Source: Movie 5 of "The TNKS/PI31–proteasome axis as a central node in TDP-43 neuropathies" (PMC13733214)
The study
The authors use cultured cells, primary mouse neurons and transgenic mice carrying a human TDP-43 mutation linked to familial ALS (A315T, under the prion promoter) to ask how TDP-43 relates to proteasome activity and to proteasome movement in axons, and what the enzyme tankyrase (TNKS) does in this.

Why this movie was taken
It is one of four movies of transgenic neurons given only the solvent DMSO; companion sets show wild-type neurons with DMSO and both genotypes with the TNKS inhibitor XAV939. Primary motor neuron cultures come from E12.5 spinal cord and were imaged live at about 6 days in vitro; about 60% of the cells in such cultures are motor neurons. Red is MV151, a fluorescent activity-based probe that labels active 20S proteasomes (1 µM, 1 h). Single panel, spinning-disc confocal. The printed clock runs from 0:00 to 3:00 (min:s), consistent with the stated 0.5 s per frame. Scale bar 15 µm.

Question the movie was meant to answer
Do labelled 20S proteasomes move along the axons of these neurons, and if so how fast, how far and in which direction?

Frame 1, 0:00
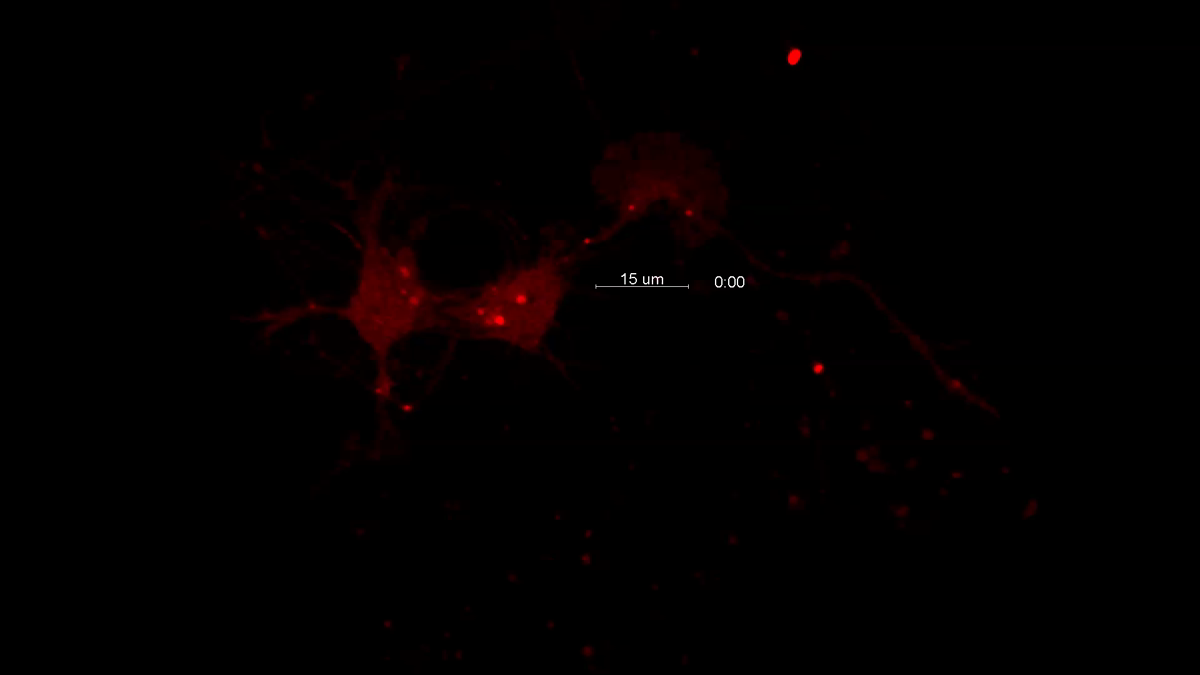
These spinal cord neurons carry active 20S proteasomes both as a dispersed pool and in bright puncta, and the movie will test whether any of these travel along axons. MV151 binds the catalytic sites covalently, so its signal reports proteasomes that were active during labelling, not how fast they degrade protein now. In other neurons, proteasomes diffuse and also move along microtubules, carried outward by kinesin and inward by dynein. PI31 is proposed to be the adaptor that couples them to motors (PMC10319324), and TNKS is reported to modify PI31. These mutant TDP-43 neurons in DMSO provide the transgenic baseline for TNKS inhibition.

Two neighbouring cell bodies hold most of the signal, with no clearly dark nucleus, which fits proteasomes in both cytoplasm and nucleus. They extend several tapering, probably dendritic processes. A thin process leads from one soma toward a broad, dim, flattened lamella, and a long, thin, axon-like process with a short faint side branch continues beyond it until it leaves the recorded field, so its real ending is not seen. Whether these belong to one cell is unclear. Puncta cluster in the somata, and a few lie along the processes and at the lamella's edge. They are too large to be single 20S particles and may be proteasome clusters, or proteasomes or probe in endolysosomes. Spots off the cells are probably debris or probe aggregates. One frame cannot reveal motion or direction.

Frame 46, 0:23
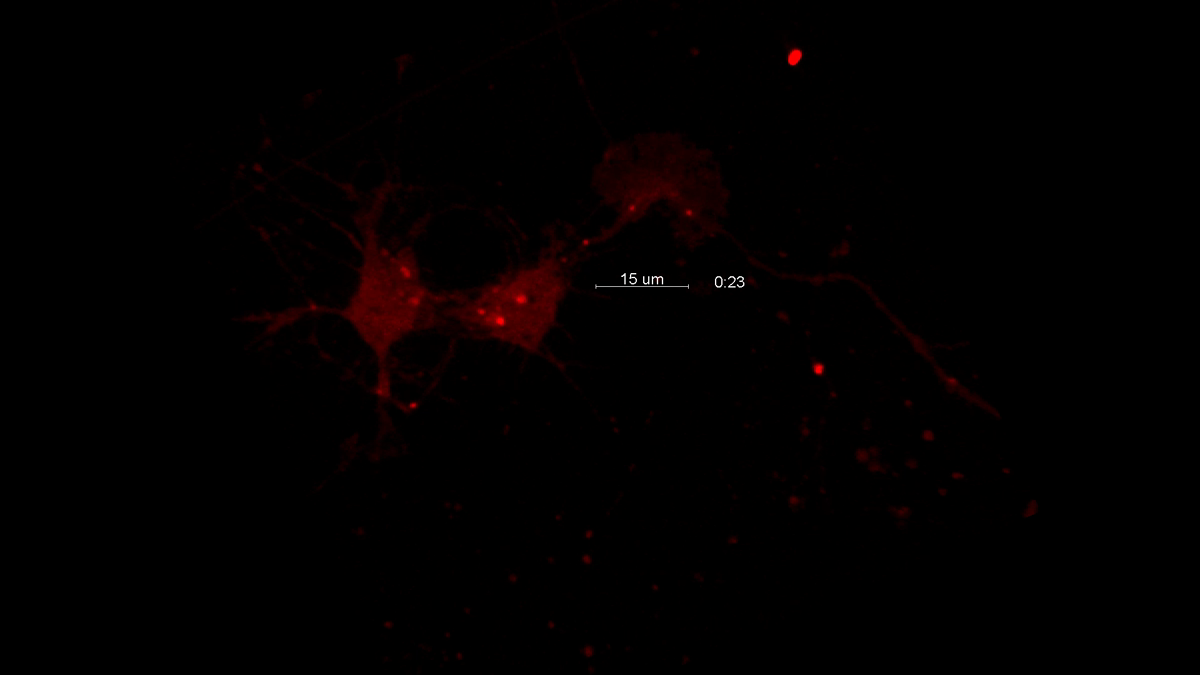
Most labelled proteasome clusters stay in place over these 23 seconds, with one clear short displacement. A bright punctum near the left neuron's lower process is almost stationary until about 0:11, then shifts roughly 1 µm by about 0:19, mostly between 0:11 and 0:15. Fine neurites, hidden by heavy compression in the first seconds, now show that this punctum lies at a bend in a thin process rather than off the cells. A pause followed by a short step fits brief motor engagement, but bending of the neurite or tethered jiggling could also produce it, and the neurite's polarity is unknown.

The somatic puncta and those on the link to the lamella hold position, as expected for clusters that are anchored or stored in organelles. The distal punctum on the axon-like process shifts about 0.5 µm toward the lamella, too little to call transport. The dispersed pool could be diffusing without visible change. No long axonal run is seen.

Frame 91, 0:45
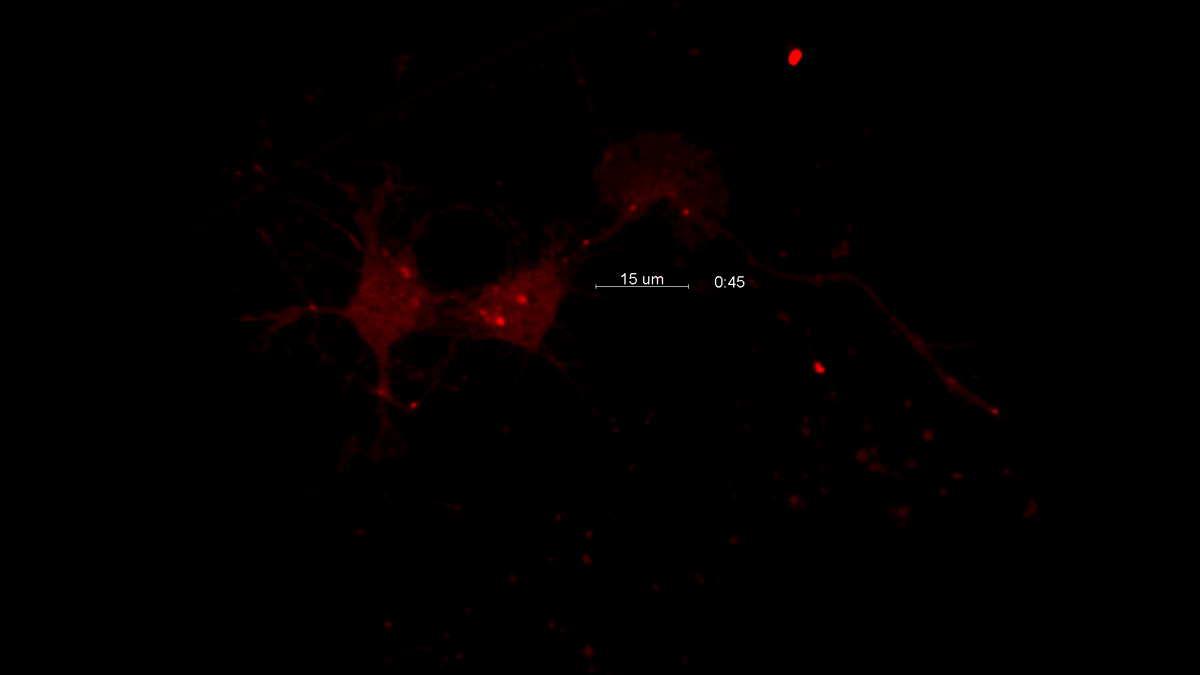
A new labelled cluster travels into view along the axon-like process, which shows that material is moving inward from the part of this process outside the recorded field. The process does not end here; the field border cuts it. A bright signal appears right at that border at about 0:25, first clipped, and becomes a complete punctum about 0.5 µm inside it by 0:45, while the neurite beside it keeps its brightness. Entry from beyond the border explains this better than local gathering or a rise into focus. The movement is inward if this is the right-hand neuron's distal axon, and slow. The distal punctum already on this process holds its place.

A second cluster begins to creep, at the far part of a thin curved neurite beside the left neuron's lateral dendrite: it shifts a little over 1 µm along the curve toward that dendrite. The punctum at the neurite bend stays where its earlier step left it. Somatic puncta and those flanking the lamella also hold position, with only submicron jitter, consistent with tethering or confinement. No long directed run is seen.

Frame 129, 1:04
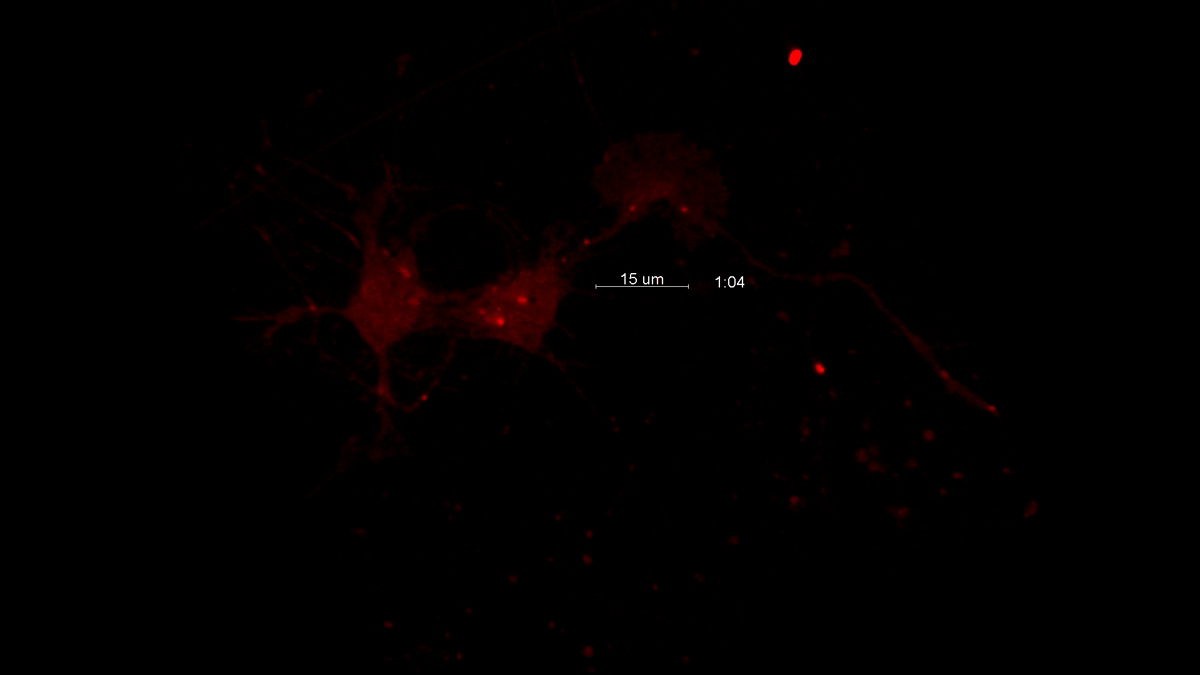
Two puncta, at the neurite bend and on the curved neurite beside the left neuron's lateral dendrite, now travel far enough to be good candidates for motor-driven transport of labelled proteasomes. The bend punctum creeps less than 1 µm from 0:45 to 0:58, then speeds up, covering nearly 1 µm between 1:01 and 1:04 (about 0.3 µm/s), for a net 2 µm. It leaves the bend and climbs the thin limb leading away from the left neuron's lower process, while the bend itself appears to stay put. This weakens neurite bending as the cause and corrects my earlier reading of a single short displacement: stop-and-go movement now fits better, probably from intermittent motor engagement. The limb's origin remains unclear, so outward and inward cannot be assigned. The curved-neurite punctum moves about 2 µm or slightly more along its path toward the dendrite, near 0.1 µm/s.

On the axon-like process, the distal punctum shifts roughly 1.5 µm toward the lamella, nearly all after about 1:00, and leaves behind the swelling where it had rested. The far-end punctum shifts only about 0.5 µm. This suggests slow movement within the neurite, although local stretching could contribute. Somatic puncta hold position, so mobility differs between clusters. The slight general dimming probably reflects bleaching or focus, not proteasome loss.

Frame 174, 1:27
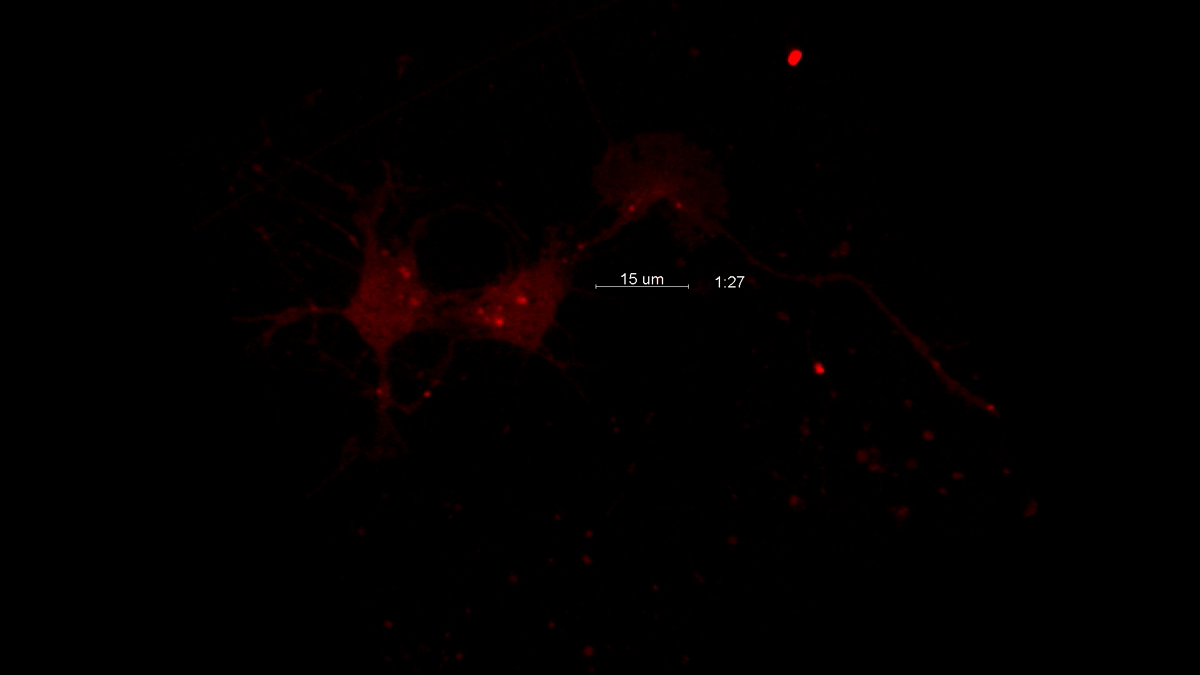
Several labelled proteasome clusters now shift in the same sense, from the axon-like process and lamella toward the right-hand soma. The distal punctum on the axon-like process advances nearly 2 µm toward the lamella, mostly from 1:04 to 1:12 (about 0.2–0.3 µm/s), then pauses. The punctum on the link holds until about 1:15, then creeps roughly 1 µm toward the soma, while the one at the lamella's far edge drifts about 1 µm inward. Their different timing, with the far-end punctum shifting under 0.5 µm, argues against whole-neurite drift and weakens my local-stretching explanation. If this is the right neuron's axon, the direction is retrograde, probably dynein-driven with long pauses, though slow cytoskeletal flow could also contribute.

The link and lamella puncta are therefore not permanently tethered, as their earlier stillness suggested. The punctum beyond the neurite bend climbs under 1 µm more and stalls by about 1:12, extending its stop-and-go pattern. Somatic clusters stay put.

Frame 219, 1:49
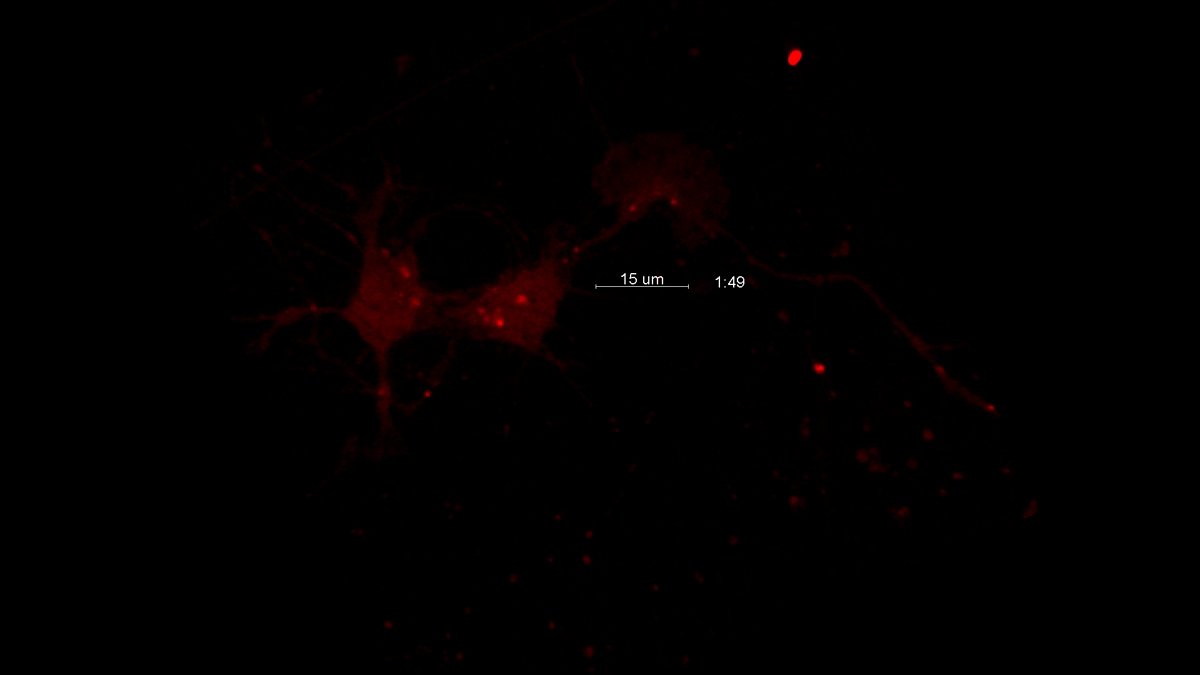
A dim labelled cargo now makes a sustained inward run along the axon-like process, the first here, and it overtakes the brighter clusters. It separates from the distal punctum at about 1:40 and covers 4–5 µm toward the lamella by 1:49, about 0.3–0.4 µm/s. A still fainter trace approaching from farther out until about 1:31 suggests that it passed the distal punctum, although splitting off from it is also possible. Cargo moving past cargo in one neurite points to motor transport, dynein-driven if this is the right-hand neuron's axon.

At the same moment, between about 1:36 and 1:45, the distal punctum slips roughly 1 µm back toward the far end. This weakens my suggestion of slow inward flow and fits cargo that can switch between opposing motors, though a loose tether or a push from the passing cargo remains possible. The punctum on the link advances about another 1 µm, mostly between 1:30 and 1:38 (near 0.1 µm/s), then almost stalls short of a small stationary cluster at the soma. The punctum at the lamella's far edge moves about 1 µm inward, while the one at its near edge stays put. The punctum beyond the neurite bend and the far-end punctum hold position; somatic clusters remain fixed.

The dispersed pool also shifts locally: signal roughly doubles toward the end of the lower branch of the left neuron's lateral dendrite, probably as that branch changes shape.

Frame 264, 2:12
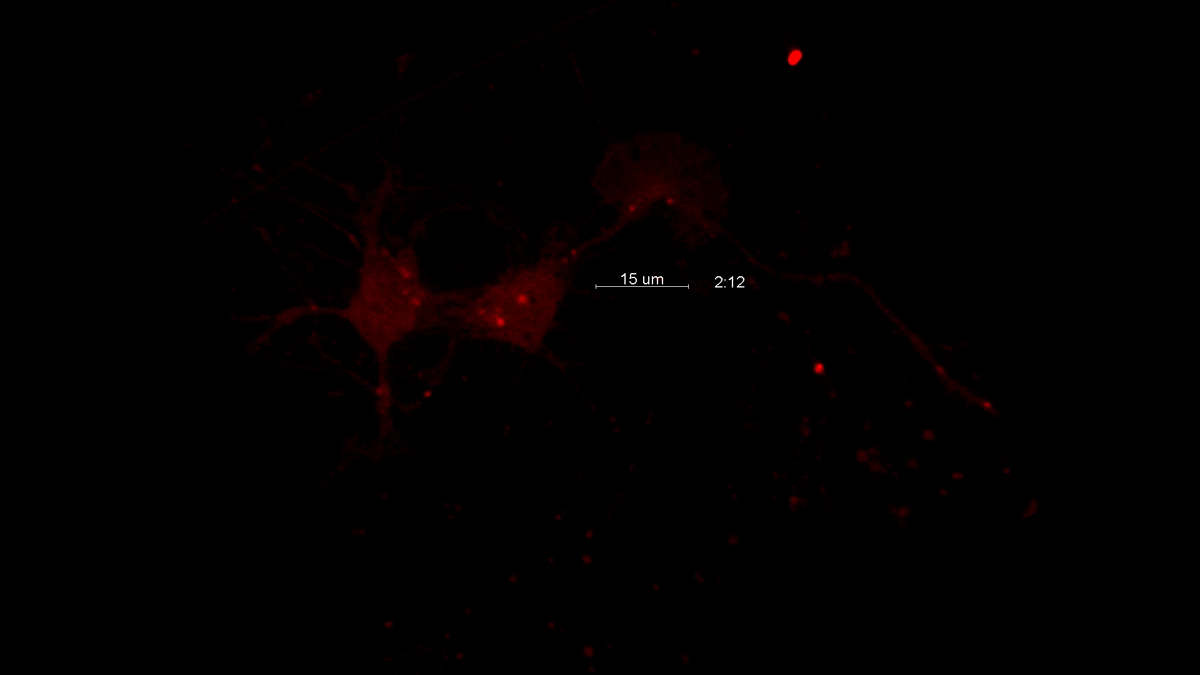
The dim labelled cargo keeps running inward along the axon-like process, so sustained transport and slow creeping now occur side by side in one neurite. It covers about 6 µm more toward the lamella at close to 0.3 µm/s, with no long pause. Such steady travel through a process whose swellings stay put is hard to explain by neurite shortening and probably reflects continuous motor engagement.

The bright clusters make only short inward moves. The far-end punctum creeps roughly 0.7 µm toward the lamella, leaving more neurite visible between it and the border of the field, as expected for cargo that came in from beyond it. The punctum on the link shifts about 0.5 µm closer to the soma, mainly between 1:57 and 2:00, then stalls again; the one at the lamella's far edge moves about as little. The distal punctum stays where its backward shift left it, so that shift has not become an outward run. Intermittent motor engagement or tethering fits these best, but local neurite movement could produce steps this small. The punctum beyond the neurite bend remains paused, and the main somatic clusters stay confined.

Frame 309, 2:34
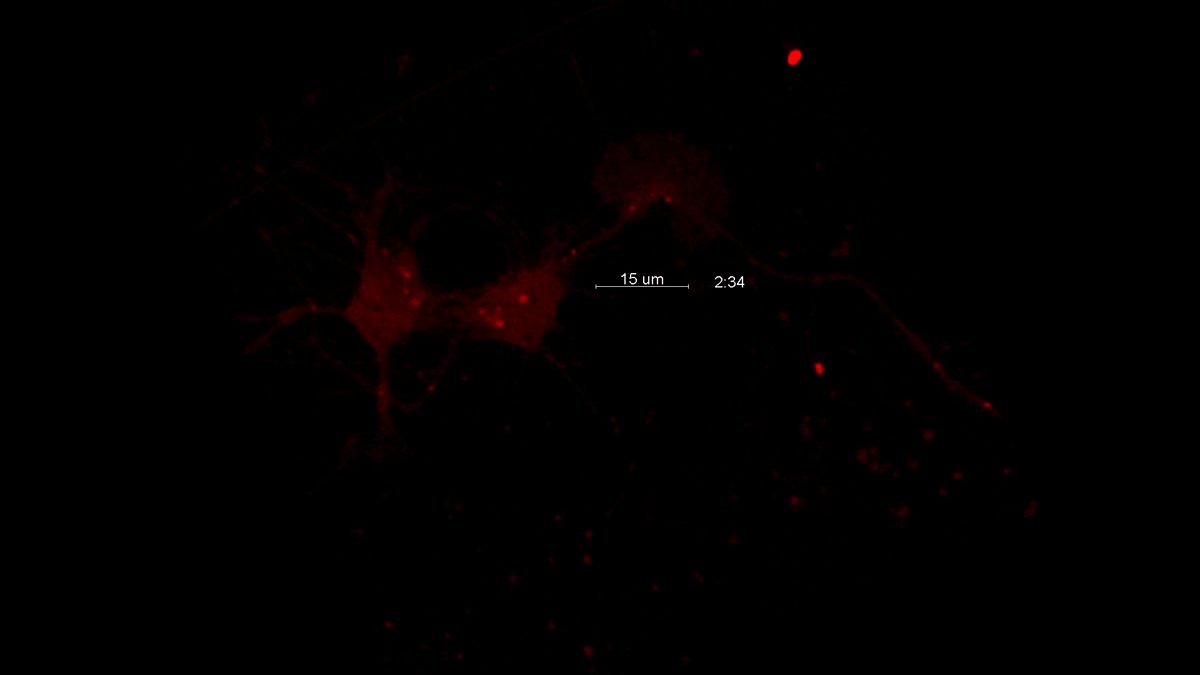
The labelled proteasome cluster beyond the neurite bend restarts after roughly 70 seconds of pause, which strengthens the stop-and-go reading. It holds almost still until about 2:20, then climbs roughly 1 µm by 2:34 (near 0.1 µm/s), in the same sense as its earlier steps. Its thin neurite can be followed past the punctum to the underside of the bridge between the two somata. Repeated steps along one path make tethered jiggling less likely and probably reflect intermittent motor engagement, although this pace is well below typical fast axonal transport. The parent cell and microtubule polarity are unknown, so the direction still cannot be called outward or inward.

On the axon-like process, the dim cargo runs nearly 4 µm farther toward the lamella until about 2:24, then pauses, so even this longer run is broken by stops. The distal punctum moves about 0.7 µm back toward the lamella, mostly by 2:23, partly undoing its outward shift. The far-end punctum stays put, favouring independent movement of cargo over whole-neurite drift. The link and somatic clusters remain essentially stationary.

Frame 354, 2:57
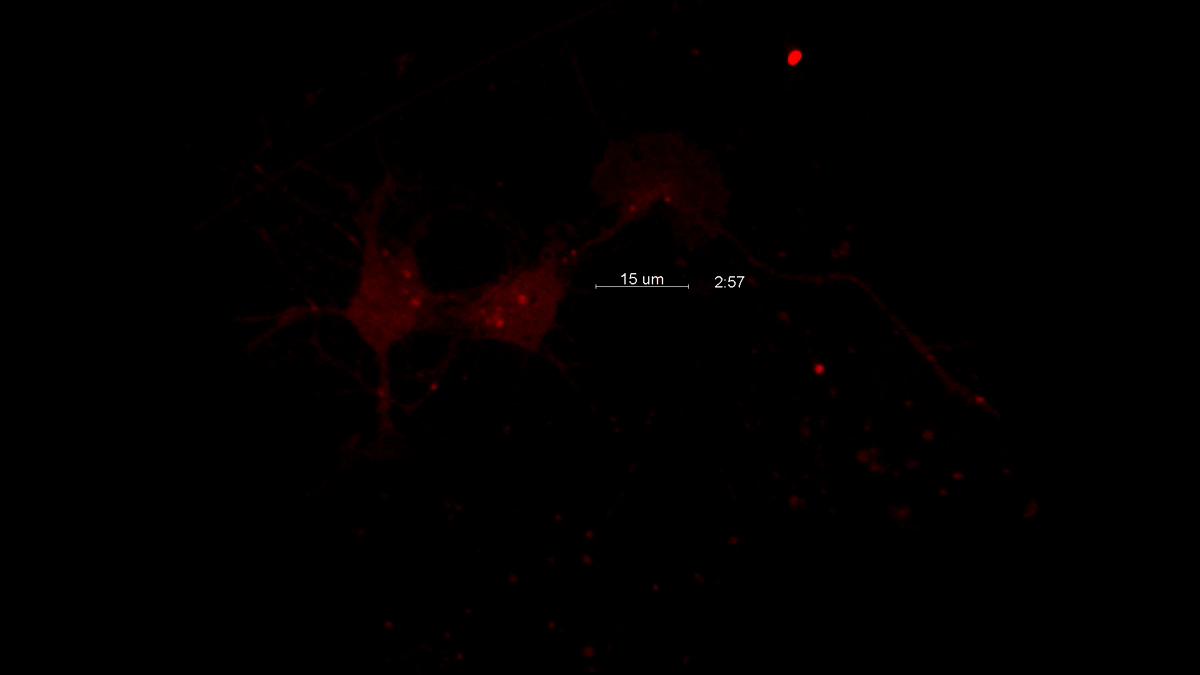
Labelled clusters resume movement in several neurites, and the largest bright step is on the curved neurite beside the left neuron's lateral dendrite. Its punctum, which has only crept since about 1:10, now runs nearly 4 µm toward that dendrite (near 0.2 µm/s, mostly after about 2:34). On the axon-like process the dim cargo restarts at about 2:38, covers some 3.5 µm toward the lamella by 2:46, then stops again.

The distal punctum stays near its place until about 2:45, apart from a brief outward dip, then moves roughly 1.7 µm inward by 2:57 (near 0.15 µm/s), more than recovering its earlier outward shift. The far-end punctum creeps about 1.3 µm the same way, spread over the whole interval, while the neurite between it and the field border does not visibly retract. These different time courses favour cargo moving within the process, probably through intermittent dynein-driven transport if this is an axon. Slow cytoskeletal flow could still add to the smaller shifts.

The punctum beyond the neurite bend adds only about 0.5 µm, and link, lamella and main somatic clusters hold position. The movie therefore shows slow, interrupted movement in most mobile clusters and one longer run by a dim cargo. It cannot show by itself whether mutant TDP-43 or TNKS causes this.

